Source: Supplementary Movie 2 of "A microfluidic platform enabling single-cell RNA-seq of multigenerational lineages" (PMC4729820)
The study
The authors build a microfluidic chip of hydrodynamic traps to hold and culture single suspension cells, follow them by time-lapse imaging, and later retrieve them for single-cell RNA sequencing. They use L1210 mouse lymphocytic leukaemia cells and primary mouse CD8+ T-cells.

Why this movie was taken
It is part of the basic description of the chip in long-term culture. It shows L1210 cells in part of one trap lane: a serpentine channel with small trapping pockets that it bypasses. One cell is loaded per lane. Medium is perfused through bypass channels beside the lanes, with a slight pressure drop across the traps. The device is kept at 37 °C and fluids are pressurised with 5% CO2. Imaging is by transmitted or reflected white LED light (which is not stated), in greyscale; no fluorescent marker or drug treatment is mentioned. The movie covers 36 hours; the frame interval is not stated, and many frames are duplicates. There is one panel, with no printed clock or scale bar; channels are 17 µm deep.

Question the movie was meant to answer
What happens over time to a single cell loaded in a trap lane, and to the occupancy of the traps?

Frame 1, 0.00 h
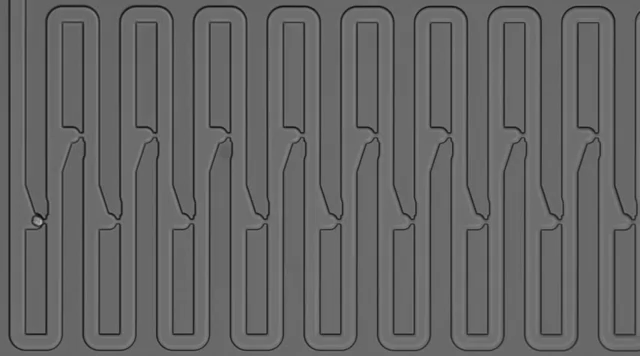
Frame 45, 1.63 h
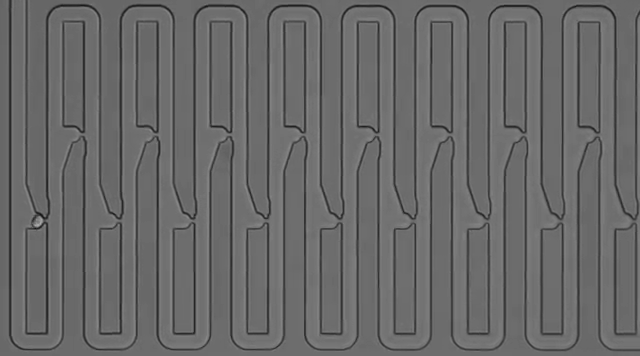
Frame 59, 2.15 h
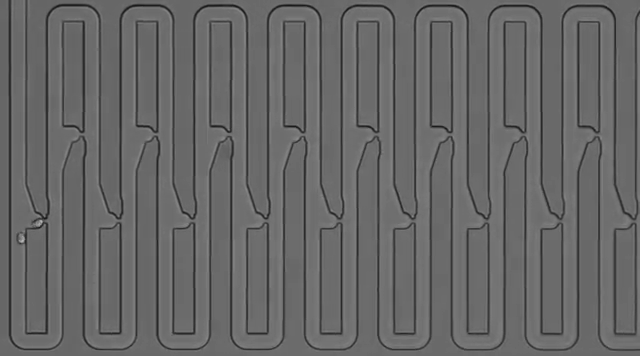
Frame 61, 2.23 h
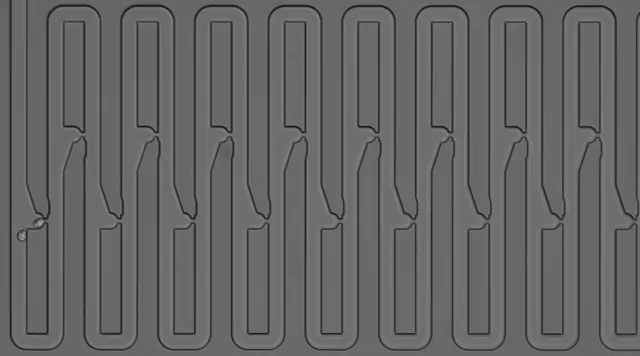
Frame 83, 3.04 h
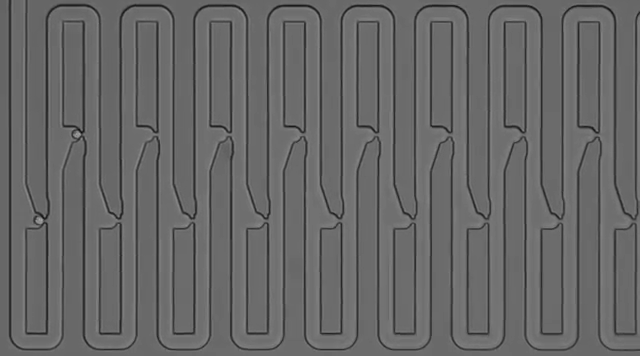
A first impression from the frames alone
A newborn cell hangs in the flow, draws back toward her sister over about half an hour, then is released abruptly. Seen: after furrowing (single at 1.63 h, two bodies by 1.71 h), the outer daughter is rod-like and about two cell diameters out in the bypass by 1.93 h. She then rounds up, moves steadily back toward her seated sister from about 2.0 h, and is gone by 2.67 h as the second trap fills. Known: dividing cells stay joined by a midbody bridge for some time after furrowing. Inference: a free cell should not return against steady flow, so an intercellular bridge may first be stretched by drag, then shorten, then be cut. If so, the trap works as a force gauge for the bridge. No bridge is resolved, and a slow fall in flow or wall contact could also explain the return.

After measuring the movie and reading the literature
Newborn leukaemia cell draws back toward its trapped sister
In two divisions of one leukaemia-cell family, the daughter swept out of a flow trap soon after division was not washed away but stayed nearby for half an hour or more and came back toward her trapped sister, as if still joined by a thread that the movie cannot show.

What cannot be tested comes first. The movie has no flow tracer and no bridge label, and no thread is resolved between the sisters. The link is therefore inferred.

What is seen is firm. In 2 of 2 cases where an outer daughter left her pocket within about an hour of furrowing, she hung in the bypass and came back. In the reported case the founder furrows by 1.71 h; her outer daughter is drawn round the corner, lies elongated downstream at 1.93-2.00 h, rounds up, and returns 12 px by 2.45 h and 17 px by 2.60 h. One sampled frame later the second trap is filled. The field is stable and frames are about 4.45 min apart.

The second case was missed by the first reader. In upper trap 3 a cell furrows by 28.4 h. Her outer daughter goes out at 28.8 h and returns 24 px by 29.3 h, with a 7 px step out midway. The seated sister shifts about 2 px off her seat while nine other seated cells stay within about 1 px. A cell from trap 2 then meets the hanging one, and three cells leave as a column with pocket 3 empty.

For a link: about seven other cells found outside pockets pass within two sampled frames without holding a place; a stuck cell would not move upstream; and in event 1 the seated sister is back in place right after release. Against it, or limiting it: both returns include an outward step; trap 2's cell left just as event 2 ended, so a disturbance or collision may have emptied pocket 3; the neighbour control speaks against reversal but not slowing, and could not be run for event 1; rounding may explain the sister's shift there; and an old cell hung for two frames. In four other divisions viewed closely the daughter stayed in the pocket and tests nothing.

My reading is a cytokinetic bridge, stretched, shortened and then cut, but a membrane tether or passive recoil in slower flow remains open. Nominal drag of ten to tens of piconewtons is my estimate from the paper's 100 um/s, well below the HeLa bridge tension. A usable force gauge is not shown.

The source paper says only that progeny are carried downstream. The nearest known result is that HeLa sisters approach each other before abscission. What is left as new is the setting: two suspension pairs of one lineage, returning against flow.

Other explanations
1. Lane flow slowed or fluctuated and a stretched link, or loosely held cells, recoiled (0.2 as main cause of the return; compatible with a link). For: flow unmeasured, event 2 moves in and out, trap 2's cell left at about the same time. Against: slowing alone does not carry a free cell back upstream; nine neighbours show no reversal in event 2. Untested in event 1.
2. Wall adhesion (0.05). For: both hanging cells touch the inner wall; an old cell lingered two frames. Against: upstream movement.
3. Lasting membrane tether, not a midbody bridge (0.2). For: long gap in event 2, the old cell's two-frame hang. Against: both long hangs began soon after furrowing.
4. Collision with trap 2's cell, not a link, emptied pocket 3 (0.3 for that step only). For: contact at 793 just before departure. Against: the seated sister was already displaced at 787.
5. Imaging or editing artefact (<0.02): stable field, distinct frames, second event.

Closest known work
Nearest: PMC9730121 (opened), review reporting Lafaurie-Janvore 2013: HeLa sisters stop separating, move toward each other, and abscission follows 10-15 min after tension falls (65 min in controls); bridge force 1.4 nN. Same: late approach, then separation near 1 h. Differs: adherent crawling cells with labelled bridges. Left as new: only the setting, two suspension-cell pairs under outside flow with return against it, bridge unseen.
PMC5823655 (opened): fibroblasts halted in suspension, bridge later ruptured by traction. Same: non-adherent cytokinesis and force on a link. Differs: no draw-back against flow in the passages read.
PMC6534395 (opened): L1210 mitosis and abscission in a flow resonator. Same cell line; measures mass, no draw-back in the passages read.
Five searches listed no paper on a tethered daughter returning against flow in a trap.

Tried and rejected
Drift and repeated frames. Direct search for the link in background-subtracted images: none resolved between separated sisters; corner lines also occur with the pocket empty and were not counted. First blob search swamped by wall residue; trap-filling times in a check too noisy to use, so releases were not counted. The cell at the last trap at 971 is probably the transit cell of 969, not a third hanging daughter; the movie ends there, so this is not certain.

